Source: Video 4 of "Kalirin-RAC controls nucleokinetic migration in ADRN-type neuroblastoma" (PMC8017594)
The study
The authors use RNAi, inhibitors and time-lapse imaging of cultured human neuroblastoma cells to ask how adrenergic-type (ADRN) cells migrate, how the nucleus is positioned as they move, and which genes are involved.

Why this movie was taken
It compares IMR-32 cells, an ADRN-type line, after control siRNA (left column), DCX siRNA (middle) or SOX11 siRNA (right). DCX encodes a core component of neuronal motility; SOX11 encodes a transcription factor known to control DCX in neurons. Top row: filming began 48 h after transfection; bottom row: 72 h. The text describes cells tracked in spheroid cultures. Grey is transmitted light. Green, present in the last frame but not the first, is probably the nuclear marker (histone H2B fused to a fluorescent protein) of the IMR-32_NM line; the caption does not say. The printed clock reads 0 min in the first frame and 150 min in the last; the frame interval is not stated for this movie, and whether the clock runs only once is unsure. Scale bar 100 µm.

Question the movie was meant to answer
Does DCX or SOX11 siRNA change how the cells move, compared with control siRNA, at either time after transfection?

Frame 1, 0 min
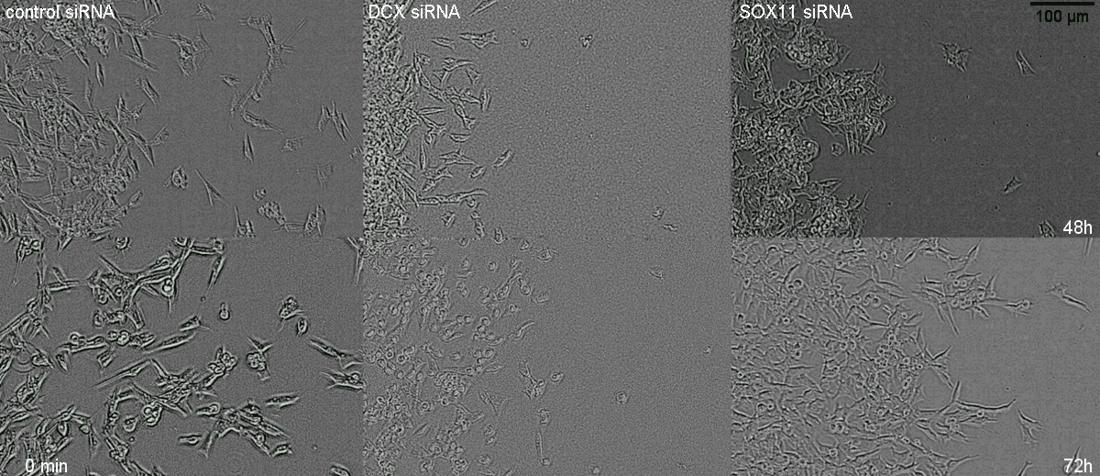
IMR-32 cells are neuroblastoma cells that keep features of the sympathetic neuron lineage, and here they appear to be leaving dense cultures, probably spheroids, for open substrate. In migrating neurons, a leading process extends first and the nucleus then follows in steps, pulled by dynein along microtubules and pushed by actomyosin from behind. DCX binds and stabilises those microtubules, so losing it could uncouple process from nucleus; SOX11 knockdown could do the same indirectly by lowering DCX, perhaps with a delay while existing protein decays.

Outgrowth is already under way in every culture. Control cells at 48 h are mostly slender and bipolar, many of them detached well ahead of the dense mass, and at 72 h they form scattered chains and small groups. DCX siRNA cells stay nearer a crowded edge at 48 h, with few beyond it, and many look shorter and rounder at 72 h. SOX11 siRNA cells are packed into cohesive clumps at 48 h, with spindle cells projecting from the margins, yet at 72 h many are spread and carry long processes, so they can still polarise.

These differences record earlier dispersal, but also seeding, adhesion and the field chosen; a single frame cannot show speed or persistence.

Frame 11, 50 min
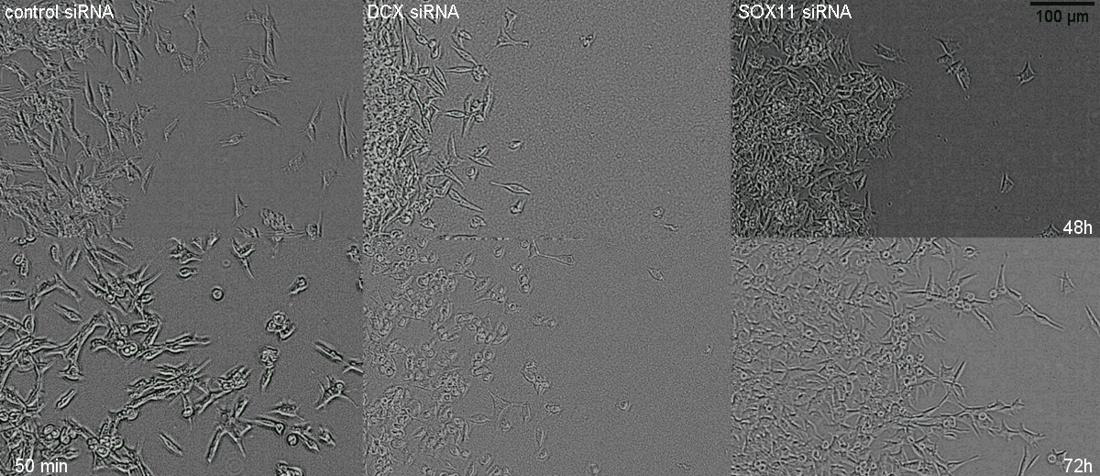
The control cells keep dispersing by making and breaking contacts rather than advancing as a sheet. At 72 h, a chain linking the upper cells to the central group comes apart within about 25 min into spindle cells and small groups, while neighbouring cells gather into new strands. Such fast turnover suggests weak adhesion and frequent repolarisation, although one rounded cell stays almost still. At 48 h, detached control cells also shift position and reshape their processes.

DCX siRNA cells at 48 h can still move their bodies as well as their processes. The tip of a chain at the lower margin breaks up from about 20 min, and two of its cells end roughly 50–60 µm further out, although the dense band behind them gains little. At 72 h, branched cells appear but the margin stays ragged and shows no clear outward wave. Weak process-to-nucleus coupling would therefore have to be partial, and nuclei cannot be followed here.

SOX11 siRNA clumps at 48 h spread, fill their gaps and carry the connected margin out about 30 µm, while isolated cells reshape nearly in place and a small detached cluster strings out into a line. At 72 h, long-process cells extend chains into open substrate, arguing against a complete block.

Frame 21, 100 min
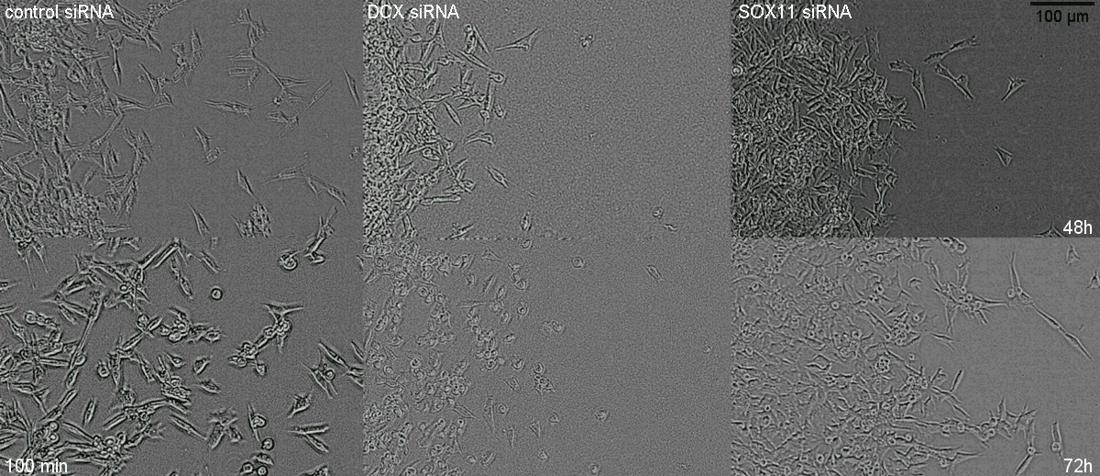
Control cells at 72 h keep converting tension-bearing chains into separate groups. A straight strand forms between the upper and lower clusters by about 75 min and is still straight, and longer, at 100 min, while the central lower chain breaks into clumps and single spindle cells. Pulling by opposed leading processes through weak junctions would probably produce both, with freed cells repolarising quickly.

DCX siRNA cells at 48 h go on moving but do not hold a course. One leader turns back some 35 µm toward the dense band, another retreats while sliding along the margin, and a third edges slightly outward, so the front as a whole barely advances. The specks further out never move or change and are probably debris or dead cells. At 72 h most cells remain short or rounded and shift little, which suits weak leading-process support, though lower adhesion or health could do the same.

SOX11 siRNA cells at 48 h are not frozen: the detached cluster splits into two pairs soon after 50 min, and the lower pair compacts, then elongates while its cells keep contact. At 72 h, an outer chain lengthens with spindle cell bodies strung along it, so cells and not only processes move outward, while the rounded cell at its base moves only slightly.

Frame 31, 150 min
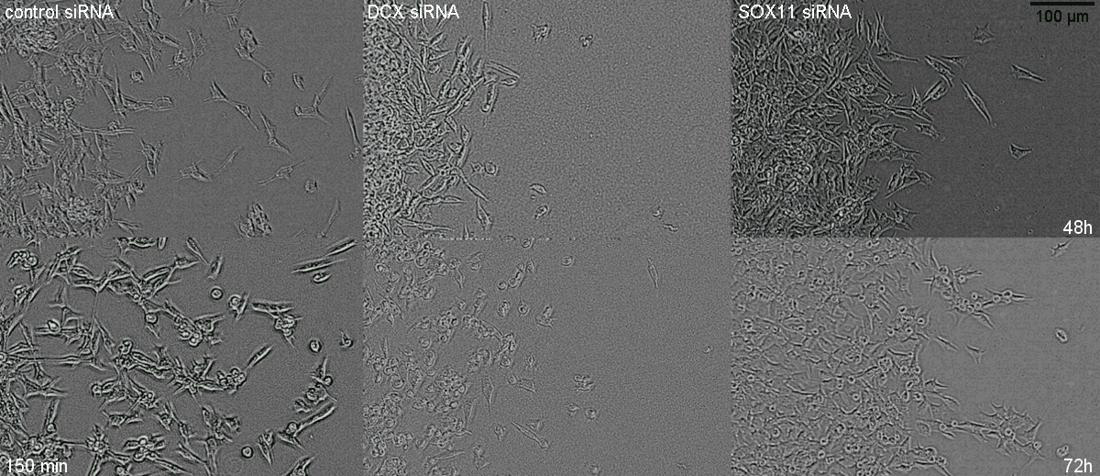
Control cells at 72 h keep remaking their network. A diagonal strand joins the upper group to the central cluster by about 125 min and persists to 150 min, while the older strand beside it breaks up. Local pulling and re-adhesion probably drive this exchange of neighbours. It is vigorous movement, but not steady outward travel.

SOX11 siRNA cells at 72 h lose their long outer chain between 100 and 110 min. It lets go of the rounded cell at its base, which stays near its original position with short processes, and the freed part jumps outward within minutes, then rounds into a compact body that rests in open substrate to 150 min, about where the outer part of the chain had been. So sudden a release suggests the chain was stretched between two anchors. At 48 h, spindle cells project from the clump and its connected edge gains another 30 µm or so.

DCX siRNA cells at 48 h translocate well: two cells at the lower margin and one higher up travel roughly 40–75 µm outward and settle as compact cells ahead of the front. At 72 h, an isolated spindle cell turns and elongates almost in place. Reduced productive movement is therefore plausible for DCX siRNA at 72 h but is not what the 48 h leaders show; coupling, adhesion and cell health remain unseparated.

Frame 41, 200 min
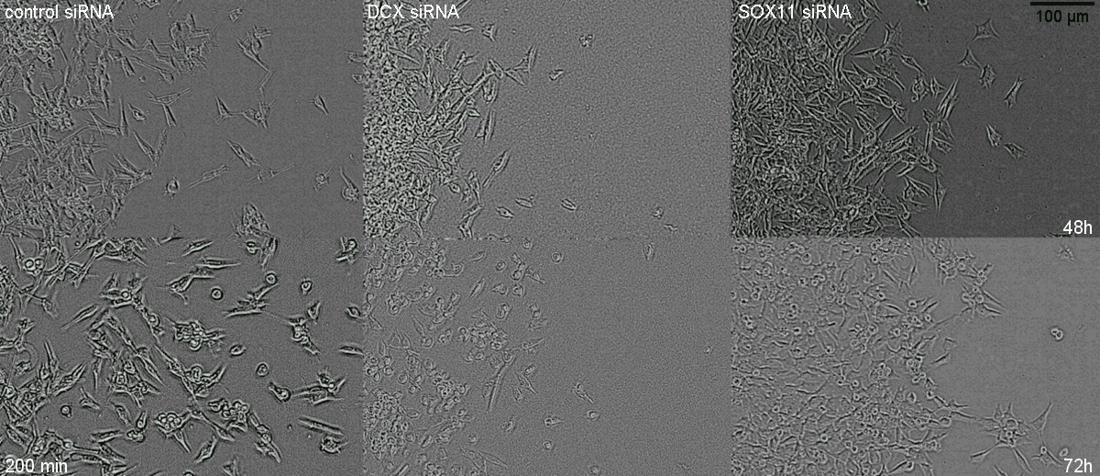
Control cells at 72 h let go of their tension-bearing links. The diagonal strand noted earlier persists to about 190 min and separates from the central cluster by 200 min, while the upper chain resolves into roughly parallel spindle cells. Rounded cells stay in compact clusters, so adhesion is not lost everywhere. Local contraction probably gathers some cells as protrusion pulls others away.

SOX11 siRNA cells at 48 h now disperse mainly as individuals: the margin loosens into outward-pointing spindle cells, and more cells stand free ahead of it after a chain there breaks up, while the connected edge itself gains only about 15 µm, half its earlier pace. At 72 h, the upper outgrowth compacts, while the lower one rounds up into a group with radiating processes, apparently pulling inward rather than travelling.

DCX siRNA cells at 48 h elongate, and one leader runs several tens of micrometres outward before turning partly back while the cell beside it retreats toward the mass; the dense front barely moves. At 72 h, some become long spindles yet remain near their neighbours: polarity persists with little net outward gain.

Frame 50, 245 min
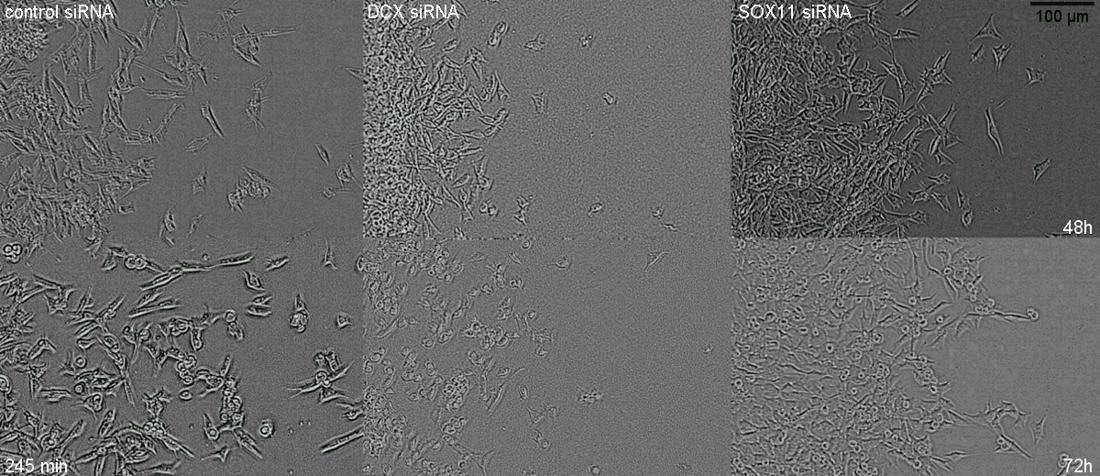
Control cells at 72 h show that a rounded cluster is only a temporary state. The compact central clump opens into an arc by about 210 min and breaks into linked smaller clumps by 245 min, while upper spindle cells line up end to end into a long chain from about 240 min. Local protrusion and pulling probably stretch junctions faster than contraction regathers the cells.

DCX siRNA cells at 48 h continue to translocate: one beyond the front moves about 85 µm in 45 min, alternately compact and spindle-shaped, a lower leader gains about 40 µm, and other cells leave the margin behind them, although the dense front still hardly advances. At 72 h the rounded clump persists.

SOX11 siRNA cells at 48 h also travel singly: one ahead of the margin moves roughly 40 µm outward while its neighbour lengthens nearly in place. At 72 h, the compact body left in open substrate starts back toward the upper outgrowth after about 220 min and covers nearly 40 µm before the chain extending toward it visibly touches it at about 245 min. Traction through a fine process too thin to see could draw it in, but so could its own movement. The lower rosette loosens into spindles.

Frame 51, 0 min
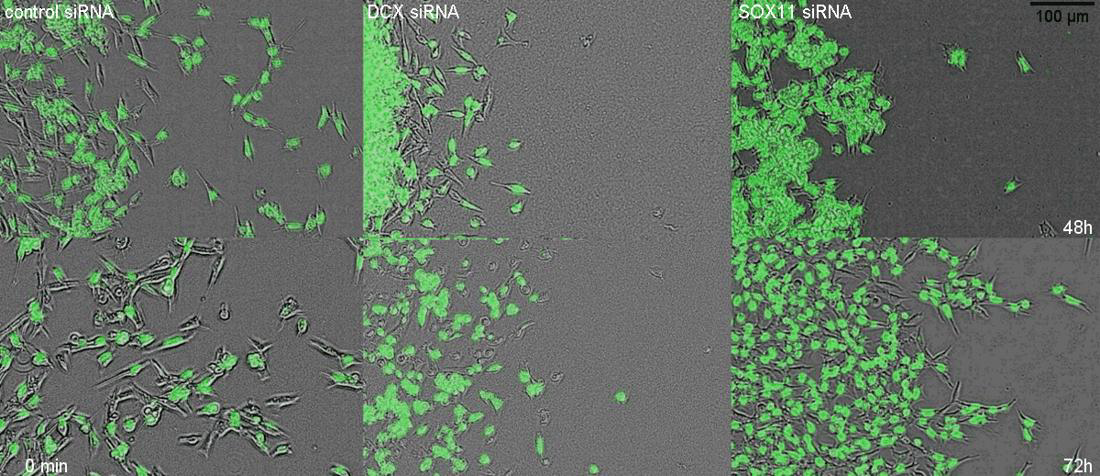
The clock has returned to 0 min over the same fields, so cells have not regrouped: this is a replay with the H2B marker added. The exception is DCX siRNA at 48 h, which resumes at its own 50 min state and so runs 50 min ahead of the clock. The marker sits in cell bodies and leaves thin processes dark, as expected for nuclei. Some cells lack visible signal, and it merges in dense clumps, so only separated nuclei can be followed.

Seen against this start, SOX11 siRNA cells at 48 h clearly dispersed by 245 min: packed, rounded clumps became elongated spindle cells that filled the gaps and carried the connected margin out roughly 125 µm. Over the same span the dense DCX siRNA band at 48 h gained only about 20 µm, yet several single cells ended well beyond the original leaders. One population advances as a loosening mass, the other sheds individuals.

At 72 h, both knockdown margins end near where they began despite process extension. Delayed protein loss could explain that contrast, but control cells at 72 h also mainly rearrange locally, and starting density differs.

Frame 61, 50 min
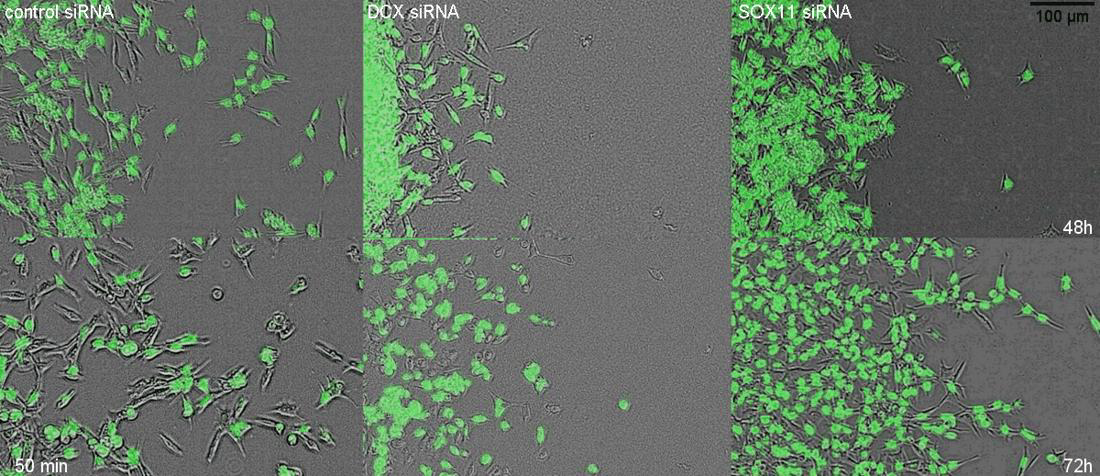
This replay lets nuclear displacement be separated from process extension. In control cells at 48 h, isolated marked nuclei travel with their cell bodies: one moves several tens of micrometres by 25 min, mostly parallel to the dense margin, so effective translocation need not mean outward travel.

DCX siRNA cells at 48 h also move their nuclei, but two leaders drift some 20–35 µm back toward the front, one of them also sliding about 50 µm along it, while another nearby moves slightly outward. Unstable direction, not only failed nuclear pulling, could therefore limit their spread. At 72 h, the isolated outer nucleus barely shifts.

SOX11 siRNA cells at 48 h loosen from rounded clumps and narrow the gap between lobes, and the connected margin gains about 30 µm. The detached group resolves into a short line of separate nuclei, so those bodies do translocate, probably by opposed pulling. At 72 h, most nuclei in the mass stay near their neighbours, while upper-chain nuclei space out along their strand.

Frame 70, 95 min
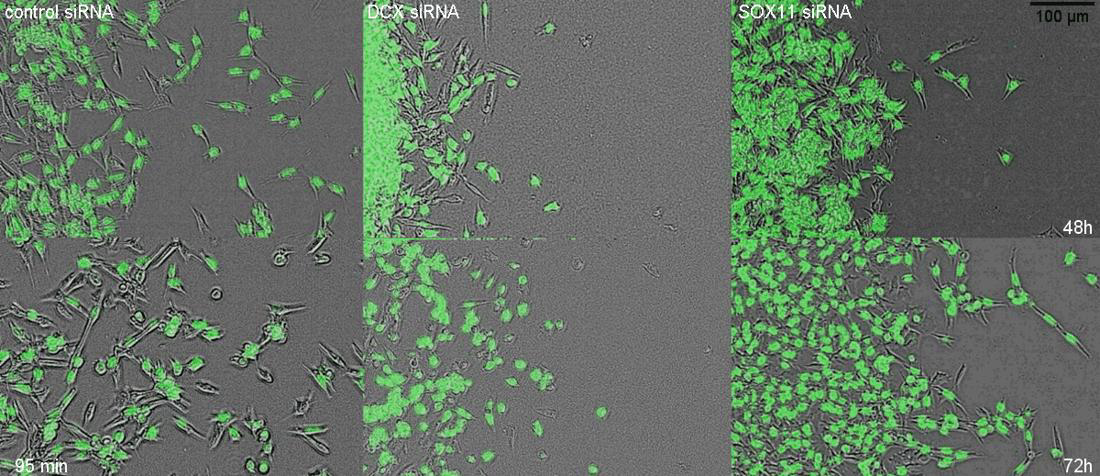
IMR-32 cells in every treatment can carry their nuclei along as they move. In control cells at 72 h, the straight strand contains several marked nuclei at intervals, so it is a tandem file of cells rather than just long processes, and mutual pulling probably straightens it.

SOX11 siRNA cells at 72 h space nuclei along the upper outer chain, and the outermost ends about 50 µm further out, so its bodies do translocate with the chain. At 48 h, one cell detaches and leads the margin, while an isolated nucleus travels roughly parallel to it.

DCX siRNA cells at 48 h advance two nuclei ahead of the lower margin by roughly 45 and 75 µm, and a third higher up by about 35–40 µm, with the process leading and the body following. At 72 h, the isolated rounded cell instead drifts back toward the mass, roughly 35 µm, while another near it barely shifts. Direction therefore varies between cells, and residual DCX or incomplete knockdown could explain the movement that remains.

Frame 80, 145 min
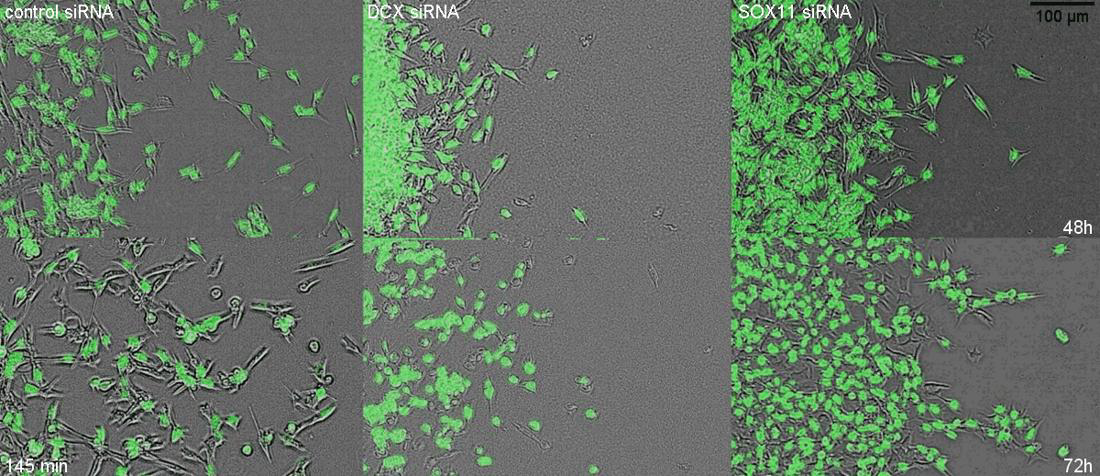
SOX11 siRNA cells at 48 h break out of their compact margin with nuclei following. Marked cells line up in a short tandem file by about 130 min, several others separate as spindles along the edge, and a cell already ahead elongates outward while its nucleus moves about 20 µm. Leading processes and nuclei therefore remain coupled here, possibly because enough DCX persists.

At 72 h, the upper SOX11 siRNA chain detaches with two nuclei in it. Between 105 and 110 min it springs at least 35 µm outward, rounds into a compact body by 115 min, and by 125 min lies back near its starting position. This is far faster than ordinary crawling in this culture, so it probably reflects stored tension and loose attachment rather than reversed migration; the lower outgrowth again gathers inward.

DCX siRNA cells differ individually too: at 48 h one leader carries its nucleus nearly 70 µm outward, mostly between 110 and 130 min, while the leader that had been beside it drops back about 75 µm, whereas isolated nuclei at 72 h gain no ground. Control cells at 72 h keep the straight file to about 115 min, then bend and break it by 135 min and regroup locally, so reversal and rearrangement are not specific to knockdown.

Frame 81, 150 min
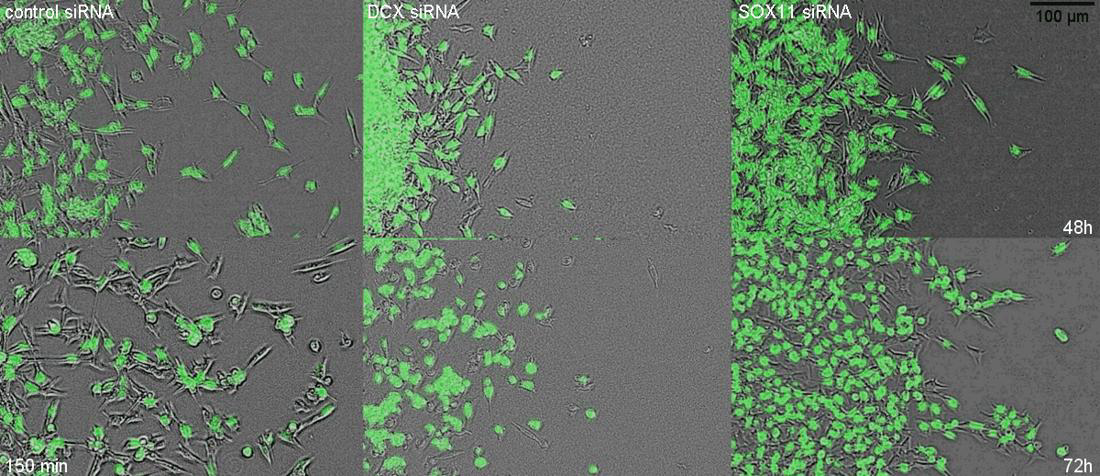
SOX11 siRNA cells at 48 h regroup within minutes, and their nuclei shift with them. One marked cell ahead of the margin moves about 10 µm to join the middle of the tandem file and another follows, while a neighbour drops back a similar distance. In the lower trio, a rear nucleus closes on the leader as the leader slips slightly inward. Such short opposed moves suggest that cells pull on shared contacts, probably by actomyosin contraction, rather than advancing together; the spindle beyond them holds its position.

In the DCX siRNA culture at 48 h, the far leader turns and its nucleus appears to move roughly 25 µm back toward the mass, whereas an upper leader edges outward. Fast translocation with reversal again fits unstable direction better than failed nuclear movement.

At 72 h, isolated nuclei in both knockdowns barely move, and control groups change little. Five minutes is too short to separate weaker motility from a pause.

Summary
IMR-32 cells migrate by extending a leading process, carrying the cell body and nucleus along, and pulling on transient contacts.

Control cells began dispersed (first run, 0 min). At 72 h they repeatedly built and broke chains: a straight file of marked cells formed by about 75 min, held to about 115 and was gone by 135.

SOX11 siRNA cells at 48 h changed most. Their rounded clumps opened into spindle cells by 150 min, and the connected margin gained roughly 125 µm by 245. At 72 h, outer chains extended, then detached, shortened or gathered, with no net gain.

DCX siRNA cells at 48 h sent a few fast leaders well beyond a dense front that advanced only about 20 µm; single leaders covered 70–85 µm within 50 min, and some turned back. At 72 h most stayed short or rounded and the margin hardly moved.

In the replay the DCX 48 h panel runs 50 min ahead of the clock while the others are in step. Its rates hold, but its replay events are the 50–200 min events of the first run.

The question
Partly. Movement differs from control at 72 h rather than at 48 h, and neither knockdown stops it.

Separated marked nuclei give the fairest comparison. At 48 h their median net displacement over 30 min was about 17 µm in control, 20 in DCX siRNA and 19 in SOX11 siRNA cells, so neither was slowed. At 72 h it was about 18 in control, 10 in DCX siRNA and 12 in SOX11 siRNA cells. The DCX difference survived every change of tracking settings; the SOX11 difference is smaller and less secure.

Delayed protein loss would fit this timing. In neurons DCX is reported to maintain bipolar shape and nuclear translocation (reviewed in PMC5487455), which suits the rounded, slow DCX siRNA cells at 72 h; poor attachment or health could look the same.

Each condition is one field with 9–45 usable tracks, nuclei in clumps were not followed, starting density differs and knockdown levels are unknown. Nuclear coupling as the cause remains untested.

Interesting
1. SOX11 siRNA cells at 48 h pass from cohesive clumps to spindles (0–245 min). SOX11 loss may delay spreading or strengthen cohesion, though late attachment could do the same. The change is clear; its cause is uncertain. Test with matched spheroids, SOX11 rescue, and cadherin and adhesion imaging.

2. Chains seem to bear tension. A SOX11 siRNA chain with two nuclei at 72 h let go and sprang at least 35 µm outward between 105 and 110 min, and control cells at 72 h held a straight file for about 40 min. I am fairly sure of the release, less of the force behind it. Cut chains by laser and measure recoil, with and without myosin inhibition.

3. An isolated, apparently unmarked cell in the DCX siRNA culture at 72 h changes from compact to spindle to spread, yet strays at most about 40 µm and ends about 25 µm from its start after 245 min. Shape change may be separable from travel when contacts are absent. Confidence is low: this is one cell. Track many isolated and contacting cells with nuclear and centrosome markers, with DCX rescue.

